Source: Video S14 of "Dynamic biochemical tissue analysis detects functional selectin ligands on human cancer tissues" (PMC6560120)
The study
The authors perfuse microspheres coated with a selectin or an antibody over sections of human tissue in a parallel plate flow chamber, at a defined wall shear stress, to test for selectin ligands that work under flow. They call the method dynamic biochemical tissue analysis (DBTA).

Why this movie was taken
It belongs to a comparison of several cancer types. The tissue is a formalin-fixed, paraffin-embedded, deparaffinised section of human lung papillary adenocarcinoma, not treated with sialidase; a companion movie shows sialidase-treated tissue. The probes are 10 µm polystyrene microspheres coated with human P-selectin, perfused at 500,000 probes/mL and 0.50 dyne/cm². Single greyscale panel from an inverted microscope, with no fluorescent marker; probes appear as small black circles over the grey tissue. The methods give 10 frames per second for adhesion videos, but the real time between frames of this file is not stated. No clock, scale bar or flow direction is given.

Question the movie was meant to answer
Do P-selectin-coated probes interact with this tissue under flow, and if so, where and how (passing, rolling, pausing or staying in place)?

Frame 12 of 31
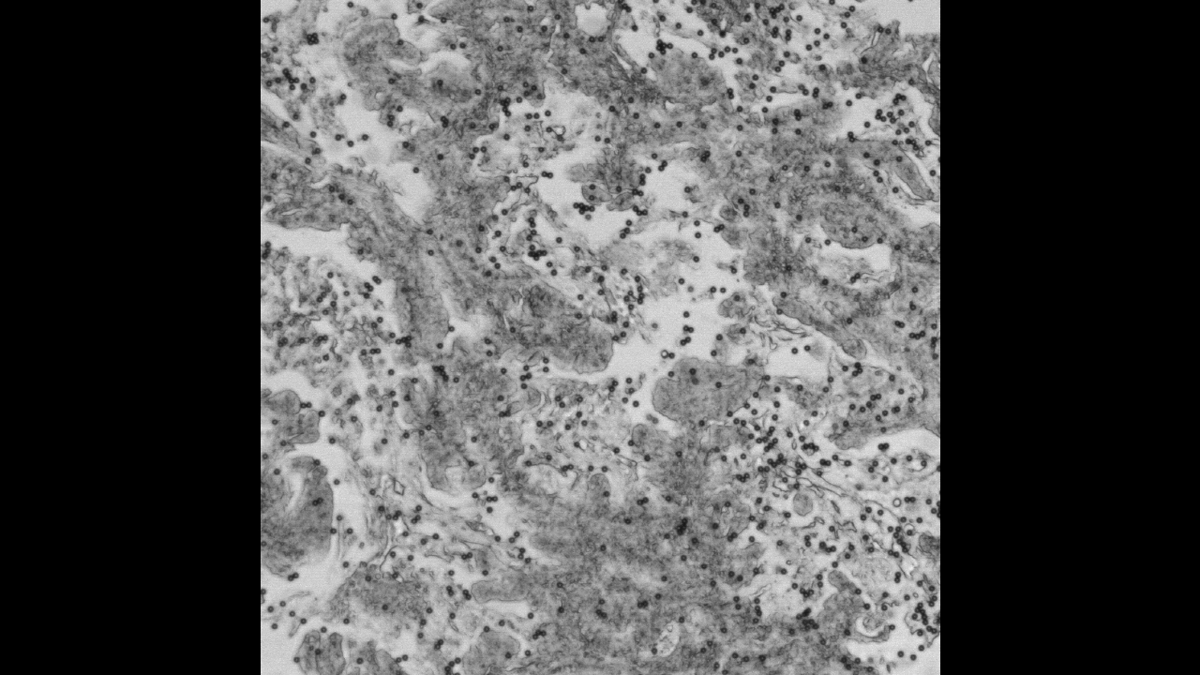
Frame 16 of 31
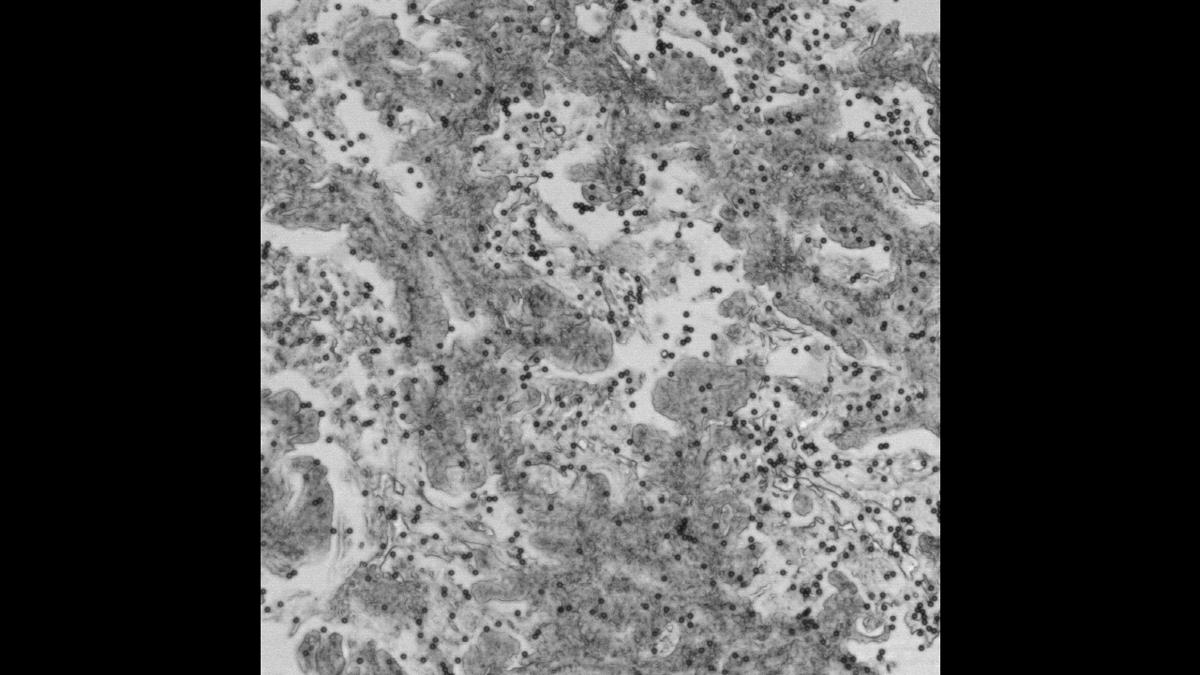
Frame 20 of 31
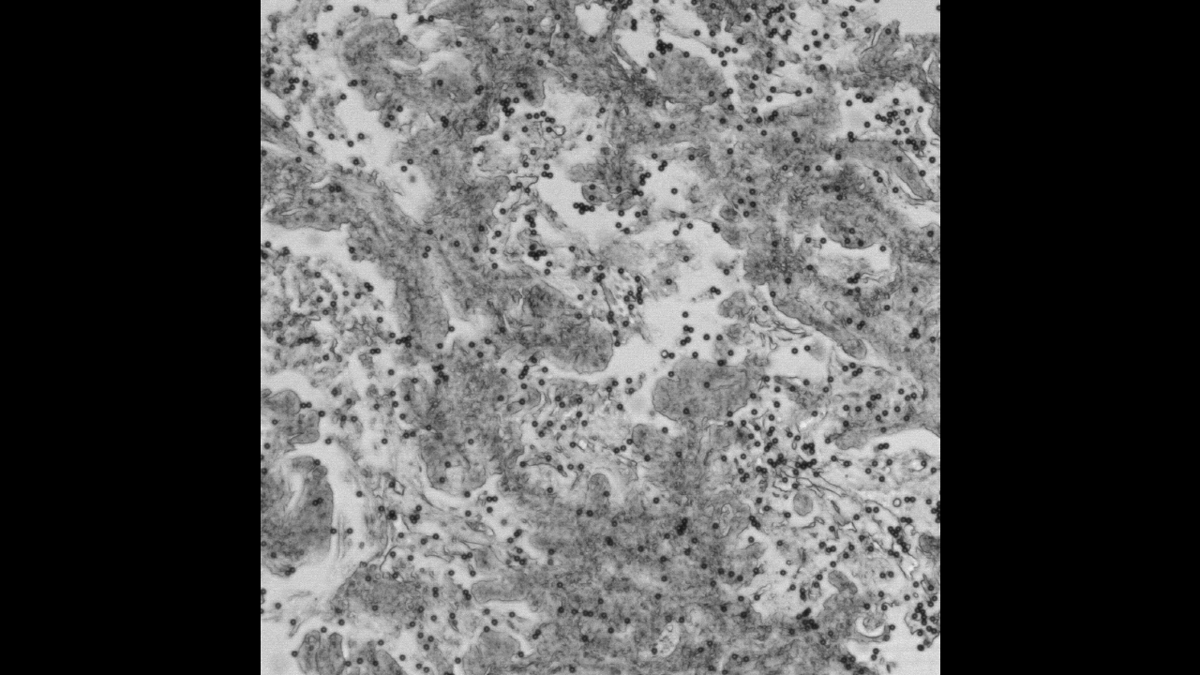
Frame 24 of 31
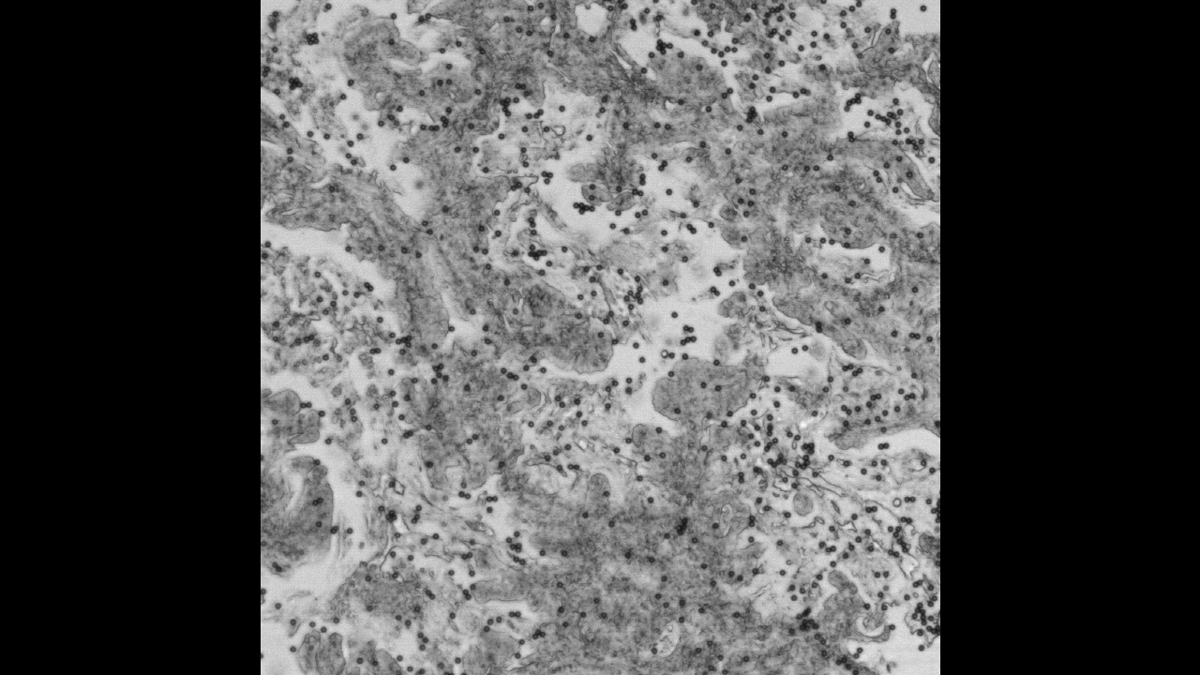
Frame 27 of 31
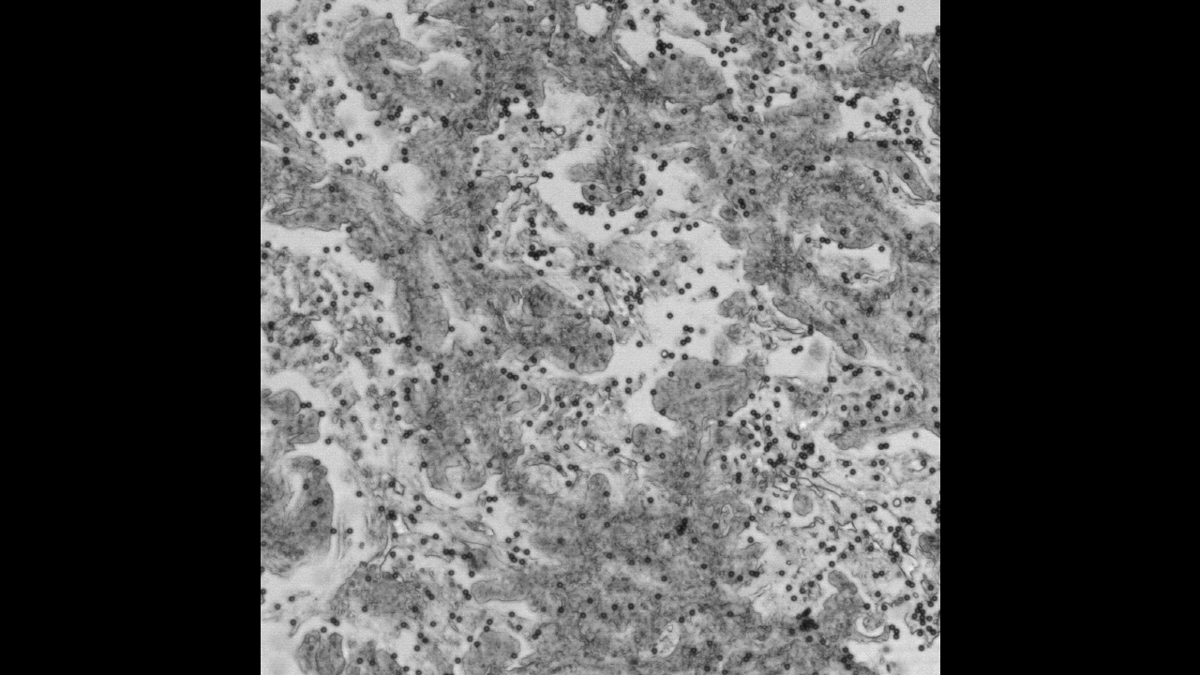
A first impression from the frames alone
A creeping probe keeps its slow speed as it leaves the tumour epithelium for apparently bare surface. Frames and notes: a probe captured on the frond creeps at about half a diameter per frame, then passes the frond's downstream border and continues at about the same speed. If only frond ligand slowed it, it should speed up toward the free near-wall rate of a few diameters per frame. Inference: either the clear zone carries a thin ligand-bearing film (secreted or smeared sialoglycoprotein in a former airspace), or the slow state travels with the probe (very close wall contact, dense coating, ligand picked up from tissue). My earlier comparison with the sialidase companion, where gap creeping was almost absent, favours a sialic-acid-dependent cause, although probe supply may differ. A ligand film in the lumen would mean that DBTA reads secreted as well as cell-bound ligand.

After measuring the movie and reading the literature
Selectin beads creep on across clear tissue gaps
In movies of two lung tumours, beads coated with P-selectin crawl slowly over the clear spaces between tissue about as often as over the tissue itself, and almost no bead does so in the two sialidase-treated companion movies; a sialic-acid-bearing coat on the clear spaces would explain this but was not tested.

P-selectin beads roll where they find sialylated ligand, so a bead leaving tumour epithelium for bare slide should be swept off. The tests that would settle why some are not (staining the gaps, bare glass, hIgG or EDTA on lung) cannot be run from these movies. What follows is a measured pattern and an untested cause.

The named bead is real: 3.65 px per frame on the frond and 3.37 after leaving, with one 6 px step at the border, while free beads move about 20. It is clear of tissue for only two or three frames, so it proves little alone.

I tracked all slow beads. In the papillary carcinoma 54 of 214 creepers touch a clear gap, and creep density in gaps equals that on tissue (ratio 0.99, CI 0.68-1.37). In a bronchioloalveolar carcinoma it is 132 of 241 and 1.15 (CI 0.92-1.44). Of 51 tissue-to-gap crossings none reaches more than 4 px per frame, although the tracker would record an abrupt release as a lost track. In the second tumour creep neither thins out nor quickens more than 90 px from tissue, and only 2 of 430 gap-interior positions end a track.

In the sialidase companions, creepers lying wholly in gaps number 0 of 18 and 1 of 67 tracks, although free beads are as frequent over the gaps. Supply and wall drag alone do not explain this.

The likeliest cause is a thin sialylated coat on the clear spaces. Faint streaks fill the bronchioloalveolar lumens. Several results go against a simple version. The papillary gap looks smooth. There, 12 of 19 crossers speed up and speed rises with distance from tissue, on few points. Gaps hold fewer firmly attached beads than tissue, and sialidase gaps still hold static ones. Clean capture of free beads inside gaps was not shown: 2 of 7 and 0 of 16 starts, but also 2 of 15 after sialidase. Ligand picked up on tissue and dragged over glass therefore stays possible, most of all in the papillary case.

The paper plots whole-field adhesion and its loss after sialidase (Fig. 6) and pools rolling with firm adhesion; I found no gap/tissue split in text or supplement. The nearest paper opened, on L-selectin and colon tumours, reports rolling where immunostaining shows nothing. Left as new is the gap/tissue measurement in two lung tumours, one movie per condition: adhesion scored as tumour-tissue ligand may include lumen.

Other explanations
(a) Probes pick up sialylated ligand on tissue and drag on BSA-blocked glass: about 22%. For: would need sialic acid on tissue; capture in gaps not shown; in S14 speed rises with distance from tissue (n small). Against: predicts decay and release with distance; S16 shows neither. Not excluded, least so in S14.
(b) Gaps are thin stroma or cell remnants the mask calls clear, i.e. ordinary tissue ligand: about 10%. For: pale debris in parts of the S14 gap. Against: S16 creepers cross smooth centres (17 of 35 tracks more than 7 px inside).
(c) Hydrodynamics or close wall contact without binding: under 5%. Against: typical creepers are at 5-10% of free speed, and the sialidase movies have equal free supply but almost no creepers. Caveat: free peaks differ (about 20 px/frame untreated, 17 in S15, 13 in S17), so flow or frame timing may not be identical; this is too small a factor to hide creepers.
(d) Linking or mask artefact: under 5%. Same code finds 214 and 241 creepers in untreated movies, none in S15 and a handful of tracks in S17; named probe also followed by eye.

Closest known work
PMC5345883 (opened, passages around search words): nearest. L-selectin microspheres roll on colon tumour sections, over most of SRCC tissue and in regions without immunofluorescence signal; mucinous metastases are often positive. Same: rolling where stain shows no ligand. Differs: other selectin and organ, and no mention of clear lumen in the passages seen. PMC6560120 (source, opened): same movies, whole-field adhesion and its loss after sialidase; no gap/tissue split. PMC4694797, PMC3406322, PMC5930952 (abstracts in search results only, not opened): MUC16 and MUC1 as selectin ligands under flow; E-selectin ligand staining of paraffin sections. PMC1866847 (Kim 1999, colon carcinoma mucins as selectin ligands): tried, not in the open collection. Left as new: the measured gap/tissue split of creeping and its near-absence after sialidase in two lung tumours. Six searches found no such report, in an open subset of the literature only.

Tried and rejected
Probe supply as the cause of the sialidase difference: rejected by free-mover counts. Acceleration to free speed on leaving tissue: 0 of 51 crossings, within the linker limit. Release at borders: track-end rate not raised there. Capture from free flow in gaps: S14 2 of 7, S16 0 of 16, S17 2 of 15, so not shown. First gap mask spoiled by static probes, replaced (a check gave no output). S2 file: template failed, labels conflict. S12 not scored. Not run because no movie is supplied: hIgG or EDTA on lung, bare glass, staining.

